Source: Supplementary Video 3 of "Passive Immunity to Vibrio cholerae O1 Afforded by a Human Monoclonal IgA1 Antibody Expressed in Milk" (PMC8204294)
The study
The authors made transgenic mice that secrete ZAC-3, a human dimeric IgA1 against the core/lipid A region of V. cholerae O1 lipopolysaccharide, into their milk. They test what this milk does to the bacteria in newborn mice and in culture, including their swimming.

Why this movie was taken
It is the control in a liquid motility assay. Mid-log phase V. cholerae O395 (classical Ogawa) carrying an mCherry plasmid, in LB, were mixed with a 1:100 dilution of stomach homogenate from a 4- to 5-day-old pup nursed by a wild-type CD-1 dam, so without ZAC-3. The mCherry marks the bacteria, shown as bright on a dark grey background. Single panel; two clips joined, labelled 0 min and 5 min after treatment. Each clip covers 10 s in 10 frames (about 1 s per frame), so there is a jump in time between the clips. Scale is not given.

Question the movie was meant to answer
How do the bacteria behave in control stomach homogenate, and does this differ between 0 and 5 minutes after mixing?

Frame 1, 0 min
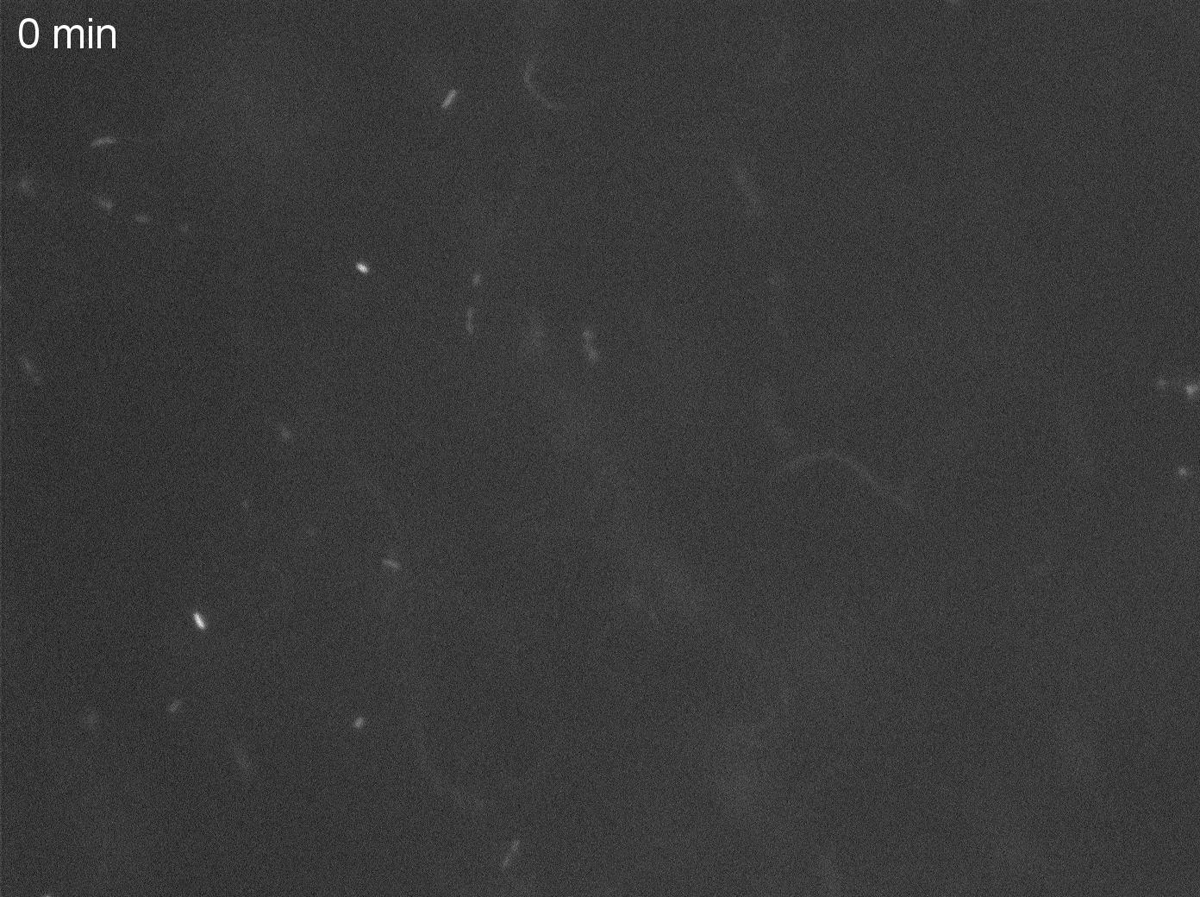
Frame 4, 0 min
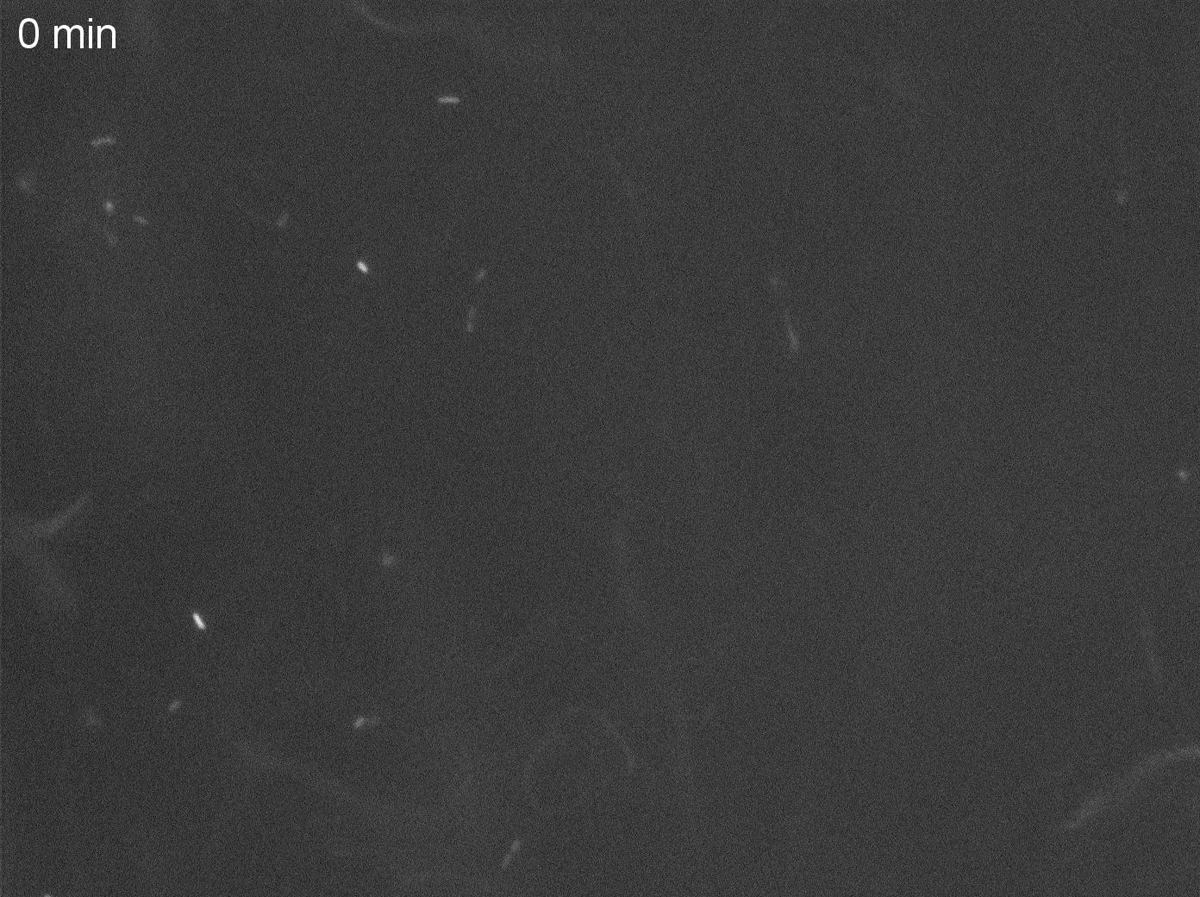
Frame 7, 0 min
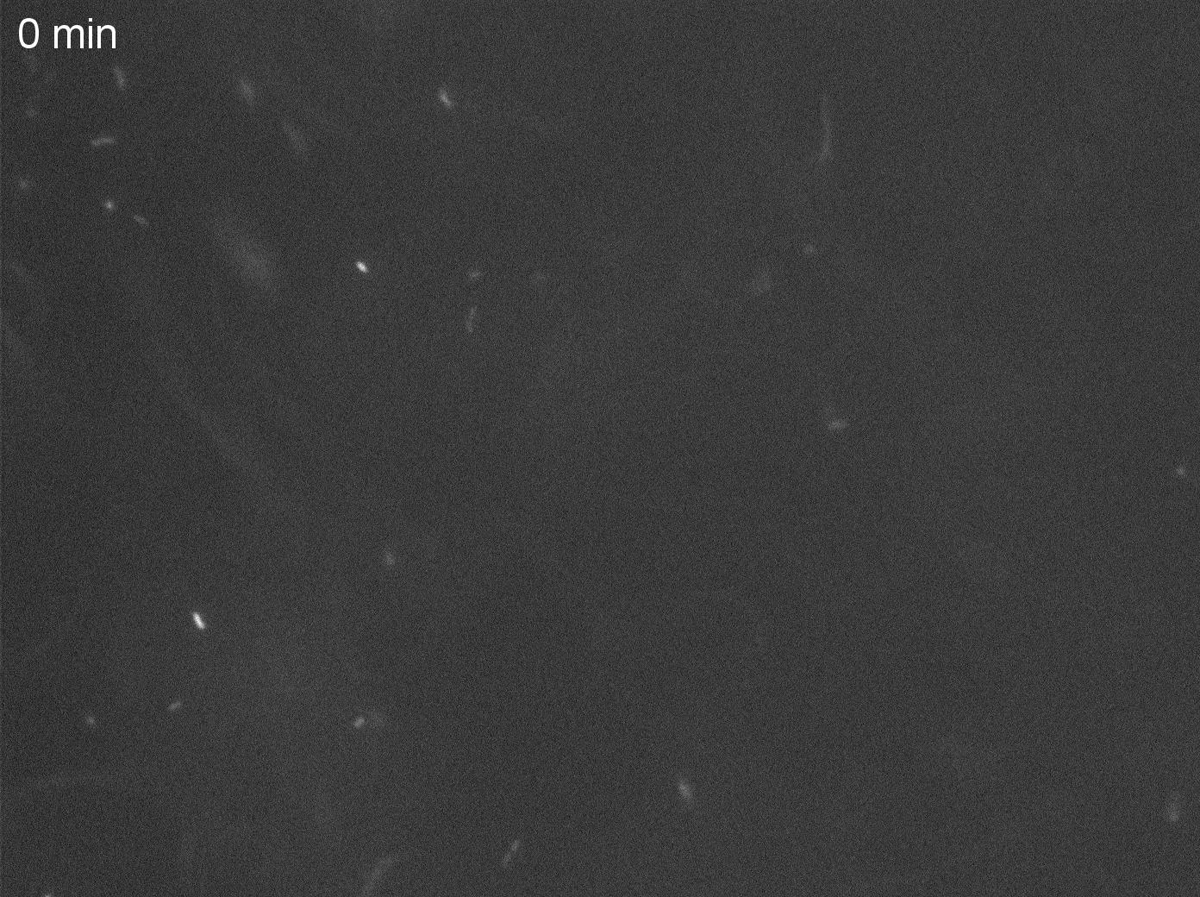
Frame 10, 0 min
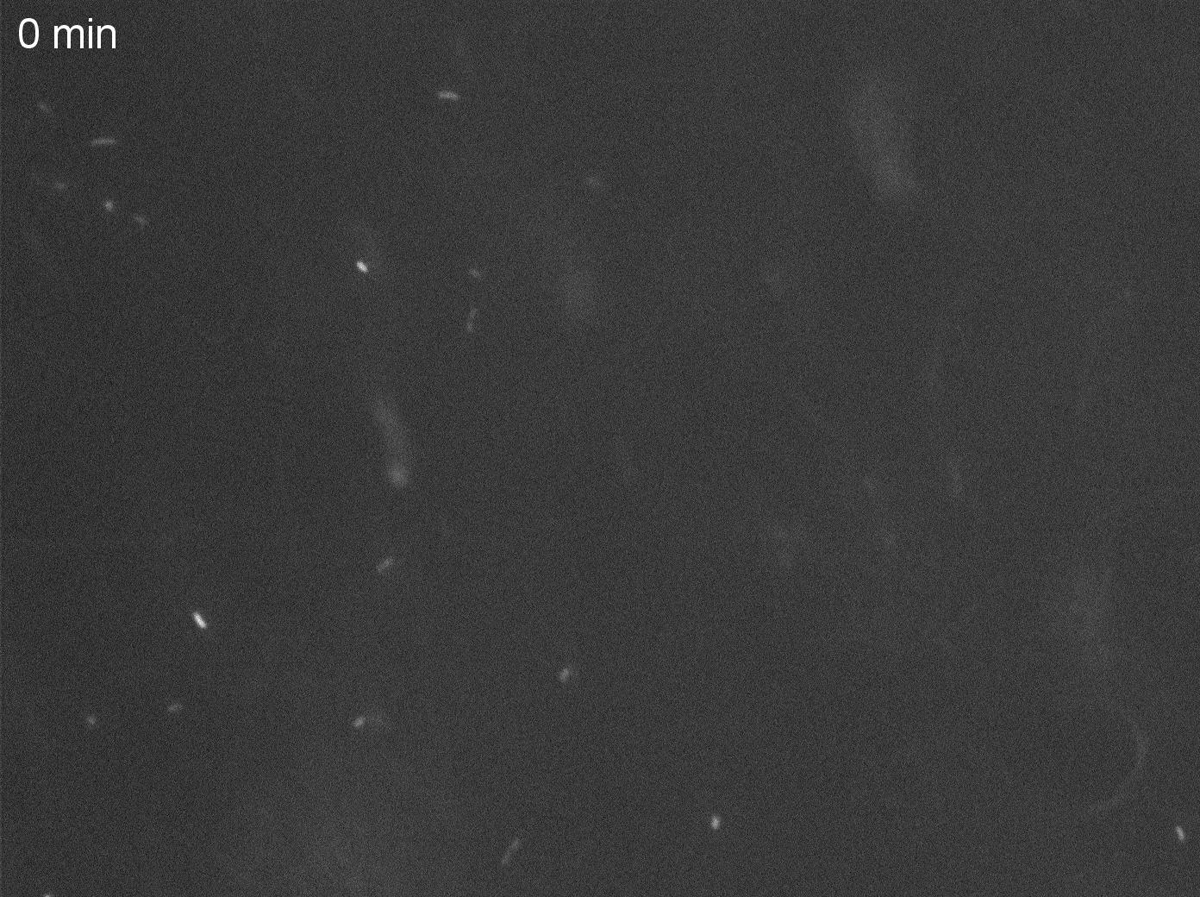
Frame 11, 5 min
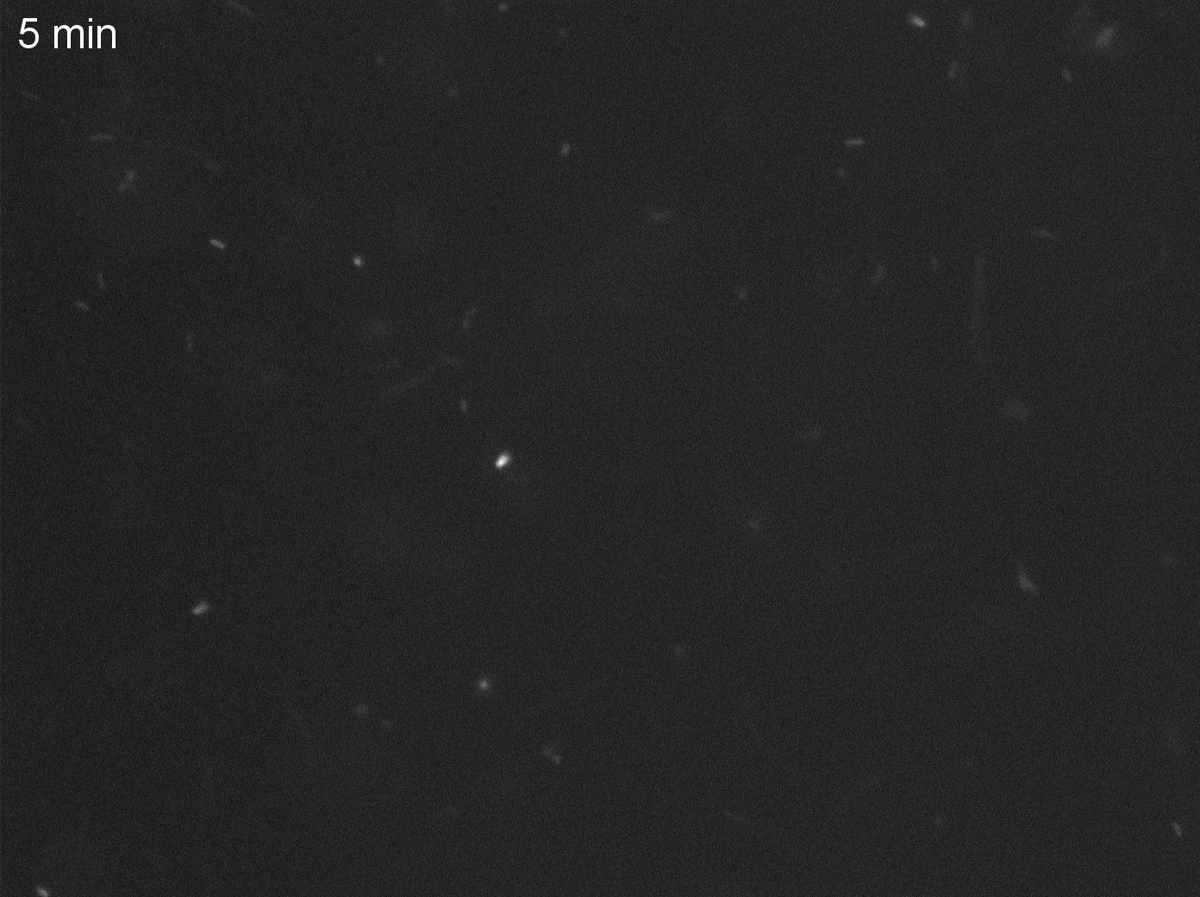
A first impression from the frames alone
Swimming paths get shorter in the control, without ZAC-3. Frames: the clearest 0 min paths span about 8 to 15 body lengths per exposure, while the clearest at 5 min span about 5 to 8 and short arcs are more common. Traces of single cells join end to end in both clips, so the effective exposure is similar and path length roughly reports speed. Inference: control stomach contents, oxygen or temperature decline under the coverslip, light exposure, or more near-surface swimming could slow or confine the cells. This matters because any antibody effect must be judged against a falling baseline. Few paths were measured, and the darker 5 min clip hides the faintest, fastest ones.

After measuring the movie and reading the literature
Shorter trails partly reflect weaker signal and flow
In this single control movie long swimming trails are scarcer after five minutes, but the later clip has a weaker signal that hides long faint trails and the early clip was filmed while the liquid was flowing, so the movie cannot show that the bacteria slowed down.

Do the bacteria swim more slowly after five minutes in control stomach contents? This movie cannot show it. The tests that would, an LB-only control, a sample kept dark, timestamps and depth tracking, do not exist here, and no other movie is a clean replicate.

The raw observation is partly right. Trails longer than 100 px fall from 34 of 190 to 29 of 343 (p=0.0019), while the median trail is unchanged, 51 against 49 px. Only the long tail shrinks.

The clips are unequal in two ways. First, signal. The same field was filmed twice, and 5 of 5 re-identified stuck cells are weaker relative to noise at 5 min, by 1.2 to 2.1 times, mean 1.6. A fast cell spreads its light along its path and is lost first: an added 150 px trail of middling brightness was recovered 84% of the time at 0 min and 2% at 5 min. With noise added to the early clip to match the mean loss, 15-16 of 120-126 trails exceed 100 px, odds ratio 1.5-1.7 instead of 2.36, not significant. Against my reading, with milder matching of 1.2-1.3 times the excess stays significant (p 0.02-0.04), and the ratio never falls below 1. Adding noise also reduces counts, so part of the lost significance is lost power.

Second, flow. At 0 min movement shares a direction: cross-correlation polarity 0.67 against 0.24, and 9 of 9 multi-frame chains head downward. Slow chains move about 36 px per frame, against 14 at 5 min. That this is settling of a fresh mount is inference. The longest trails are not aligned with it, so flow does not explain them, but trail length at 0 min is not a clean measure of swimming speed.

I judge that detection and drift account for most of the difference (about 60%). A shorter exposure would also dim cells and shorten trails. More near-surface swimming is plausible: objects per frame double, and turns favour one hand in linked pairs (42 to 19), but not in chains (6 to 6). V4 shows fewer long trails too, but with antibody and drift.

The paper plots motile fraction, not speed: about 0.78 and 0.75 in control homogenate. Cells 'seen to move between frames' were counted as motile, and drift is present in V2 and V4; whether carried cells were excluded is unknown. O395 speed variation and curved surface swimming are already described. What remains is a caution about the assay.

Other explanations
(These can add to each other.) (a) Shorter exposure at 5 min: would give both weaker stuck cells and shorter trails. Against: caption states 10 frames in 10 s; bleaching or focus also dims. End-to-end trails do not fix the interval. Cannot be tested without timestamps; about 15% as main cause.
(b) More near-surface swimming at 5 min: objects per frame double (27 to 54), tight arcs, linked pairs with turns 42 counter-clockwise vs 19 clockwise, against 8 vs 11 at 0 min. Against: pairs not independent, chains show 6 vs 6, stuck cells in view in both clips. Needs depth data; about 12% as main cause, more as contributor.
(c) True slowing (oxygen, temperature, light, stomach contents): residual odds ratio of 1.2-2.0 after matching and same sign in V4. Against: equal medians, Fig. 5B nearly flat. Needs LB-only and kept-dark controls, which do not exist here; about 12%.
(d) Display darkening alone: grey scale does not matter, but a real signal-to-noise loss lies beneath it, so the first reader's caveat was right.

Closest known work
Nearest opened: PMC8478464 (passages), O395-NT tracked in 3D at mean 94 um/s in buffer, with frequent speed decreases and curved runs at the bottom surface; same strain background, but tracked in bulk buffer, with no 0 vs 5 min or stomach-content comparison. PMC8088521 (passages): O395 speed rises with alkaline pH and fresh medium, and systematic drift is removed from its bead tracks. PMC7683404 (passages): O395 motile fraction after 5 min with antibody, streak images; no time course in passages read. PMC13079933 (passages): light speeds strain AJ10 under blue, not green or red light. PMC12423643 (abstract only): surface accumulation of swimmers, a lead. Left as new: only an assay caution, that drift and changing signal affect these videos; no new biology.

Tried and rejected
Photon-transfer gain estimate: slopes inconsistent, one negative. Equal SNR from single-pixel amplitudes overturned by flux and smoothed SNR. Flow as sole cause of the longest trails: rejected. Near-surface handedness: per pair yes, per chain no. Chains with >100 px steps at 5 min look like false links, excluded by the <60 px cut in a check. First injection test was too faint to be decisive, replaced by a check. A check gave no output and was rerun as checks. False objects in sign-inverted images 4.5 vs 9.6 per frame, so the 5 min denominator includes more noise. DIC trail lengths contaminated by debris.

